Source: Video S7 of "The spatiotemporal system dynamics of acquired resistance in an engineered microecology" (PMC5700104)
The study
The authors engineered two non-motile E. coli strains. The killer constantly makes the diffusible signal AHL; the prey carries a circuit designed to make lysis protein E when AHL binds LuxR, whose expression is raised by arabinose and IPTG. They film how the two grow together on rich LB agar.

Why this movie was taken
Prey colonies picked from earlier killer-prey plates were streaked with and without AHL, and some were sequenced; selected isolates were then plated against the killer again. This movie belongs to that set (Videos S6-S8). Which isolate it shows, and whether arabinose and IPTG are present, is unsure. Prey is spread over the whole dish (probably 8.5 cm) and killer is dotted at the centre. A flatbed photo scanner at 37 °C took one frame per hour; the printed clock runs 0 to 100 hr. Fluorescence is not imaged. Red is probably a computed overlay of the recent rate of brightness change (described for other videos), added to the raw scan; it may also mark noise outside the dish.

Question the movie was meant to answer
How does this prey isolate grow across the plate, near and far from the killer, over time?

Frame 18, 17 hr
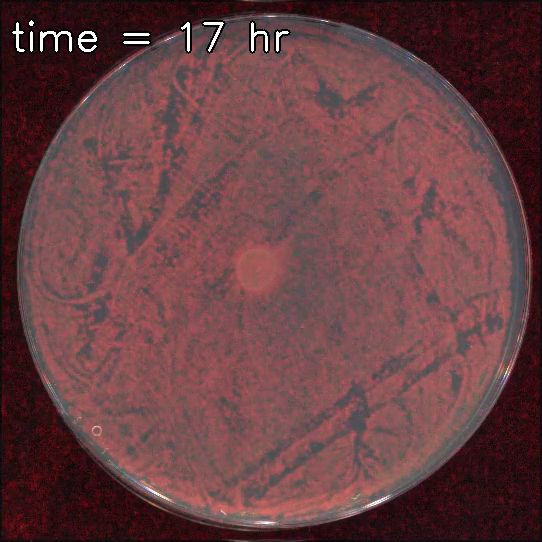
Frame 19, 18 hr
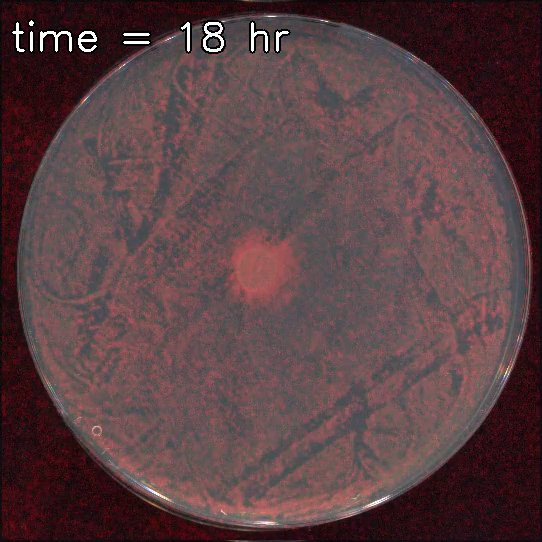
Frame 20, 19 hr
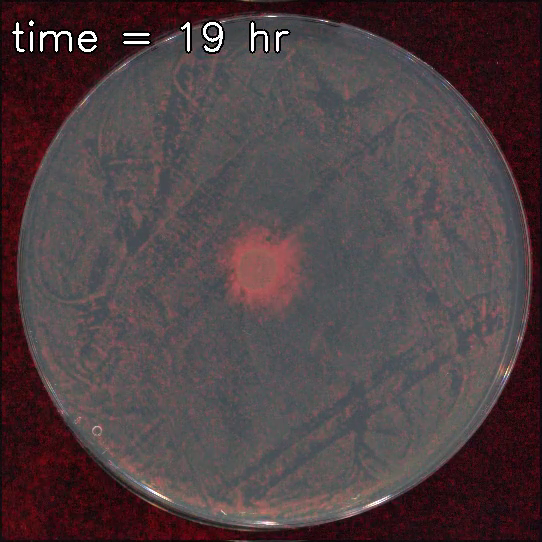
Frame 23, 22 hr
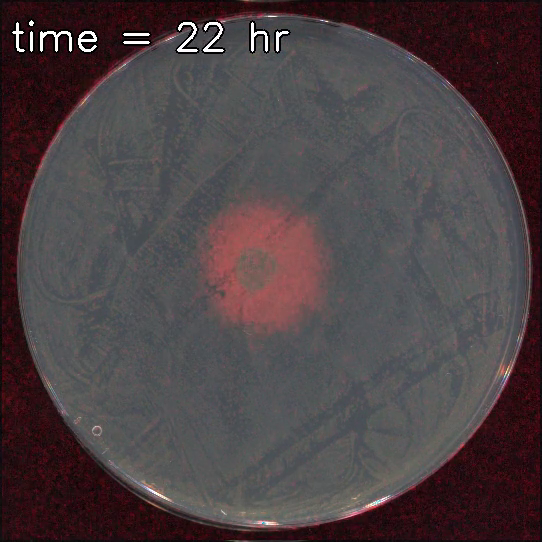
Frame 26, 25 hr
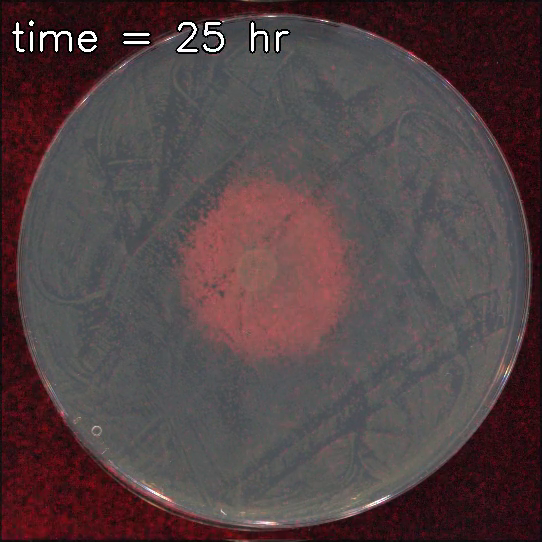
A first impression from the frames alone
A killer-centred wave of second brightening crosses prey that had nearly stopped growing. Seen: after the lawn quiets at 16-19 hr, a collar of renewed change appears at the killer's rim. It becomes a disc by 25 hr and a ring by 27-31 hr, and reaches the outer lawn by about 37-40 hr. The killer's outline does not spread, so resident prey is responding. By my earlier measurements the front moves at about 1-1.5 mm/hr without clear slowing. Established: a threshold fed only by diffusion from a fixed source usually slows with distance, whereas a relayed signal can hold its speed. Inference: responding prey may re-emit or release something (amino acids, an alkaline pH shift, lysis products) that triggers its neighbours, with the killer as igniter. The designed circuit predicts loss near the killer, not a travelling gain. Growing AHL supply or a pre-existing readiness of the lawn could also keep the speed steady.

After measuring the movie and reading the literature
Killer spot launches a brightening wave through prey
On both plates that paired a lysis-resistant prey with killer bacteria and no inducers, where the authors listed no wave, a ring of renewed brightening starts at the killer spot and crosses about 3 cm of slowed lawn at roughly 1.4 to 2 mm per hour without slowing; its cause is untested.

Two tests limit this report. A path test for relay gave no consistent support, and no plate carries resistant prey without killer, so the killer's causal role rests on geometry.

The wave itself is clear. Video S7 is PreyR2, whose lysis gene E carries a transposon, with killer at the centre and no inducers. The paper says the killer had no apparent effect on such prey and lists no wave. Yet the lawn grows from about 10 to 18 hr, slows sharply, then brightens again outward from the killer's rim. The green channel, into which the overlay leaks under 1%, gains about 6 units as the ring passes. The leading edge reaches 6.5 mm at 19.5 hr and 36.5 mm at 37.5 hr. The killer's edge stays put, and first-growth time hardly varies with radius.

The front does not slow. Straight-line travel beats square-root spreading in 12 of 12 sectors on each plate, and the outer part is somewhat faster. Simulated diffusion from a steady source misses by about 9-11 hr. That is as far as kinetics goes. A steady source acting on a lawn that becomes readier fits within 0.6-0.8 hr, so re-emission is not required. Locally denser lawn responds earlier, whereas lawn upstream has no consistent effect: its sign differs between the plates. This leans toward local readiness over relay, without deciding it.

The wave appears on 2 of 2 plates of resistant prey without inducers (S6, S7) and on 0 of 1 with inducers (S8). S10 shows only an early collar and centre-first finish. In original prey, S4 and S5, the published ring is later and dims the lawn. The brightening ring thus differs from the 'ring of death' and does not need intact E in these two isolates.

My reading, inferred, is a metabolic transition on glucose agar, advanced near the dense early killer spot. Against it, neither the original prey nor S10 shows a similar separate ring on nominally the same medium; blue does not rise with green, so growth is unproven; and S8 changes sugar and LuxR together.

The nearest paper is the source itself. Work opened on cross-feeding inside single colonies has no centimetre-scale front. What is left as new is the early brightening wave on plates reported as unaffected, two plates in all, mechanism unknown.

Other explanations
1. Relay by responding prey: about 30%. For: no slowing; Fisher front would need only 0.12-0.28 per hr at assumed D 4 mm2/hr. Against: if passed along, thin lawn upstream should delay patches beyond it. Upstream coefficients were -0.47, -0.46, -0.42 in S7 (shift p 0.34, 0.03, 0.28) but -0.21, +0.17, +0.29 in S6 (0.64, 0.58, 0.03): no consistent effect.
2. Steady diffusing source, fixed threshold: misses by 8.7-10.7 hr rmse; under 5%.
3. Exponentially growing source: 0.39 hr (S7), 1.00 hr (S6), only at 0.6 per hr, D 4, sustained to about 37 hr; killer edge is fixed and its green plateaus by about 26 hr. About 10%.
4. The paper's lysis wave: opposite green change, E disrupted; under 5%.
5. Uncoupled pattern from spreading or lawn age: first growth varies little with radius (rho 0.17 S7, 0.39 S6); about 5%, no killer-free plate.
6. AHL-LuxR effect without E: inducers raise LuxR yet the wave is absent; about 5%, not excluded.
7. Overlay or scanner artefact: present in green, absent in S8; rejected.

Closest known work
Nearest: PMC5700104 (opened, the source): same plates and geometry, killer-centred wave in original prey at about 40-65 hr that dims the lawn. New here: an earlier (19-40 hr) brightening wave in two E-disrupted isolates, on plates listed as having none.
PMC4376365 (passages opened): acetate cross-feeding between layers of single E. coli colonies; no lawn-crossing front.
PMC8579308 (passages opened): alanine cross-feeding over tens of microns; no centimetre wave.
PMC9238402 (passages opened): internal pH imaged in E. coli colonies; a method only.
PMC4340222, PMC6446979 (openings of abstracts only): stationary-phase de-acidification and glucose-acetate diauxie, not spatial.
Nine searches covered titles and abstracts of open papers only.

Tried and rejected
Overlay-only artefact (green leak under 1%). Square-root spreading (loses in 12 of 12 sectors on both plates). Steady-source diffusion. First-growth time as cause. Killer overgrowth. Identity with the kill wave (opposite sign). Upstream-density evidence for relay: inconsistent between plates, so relay lowered from 0.4 to 0.3. S10 aligned trace begins in continuing first growth and is not counted as a repeat. Apparent acceleration kept modest: size depends on measure, and outer sectors are clipped.

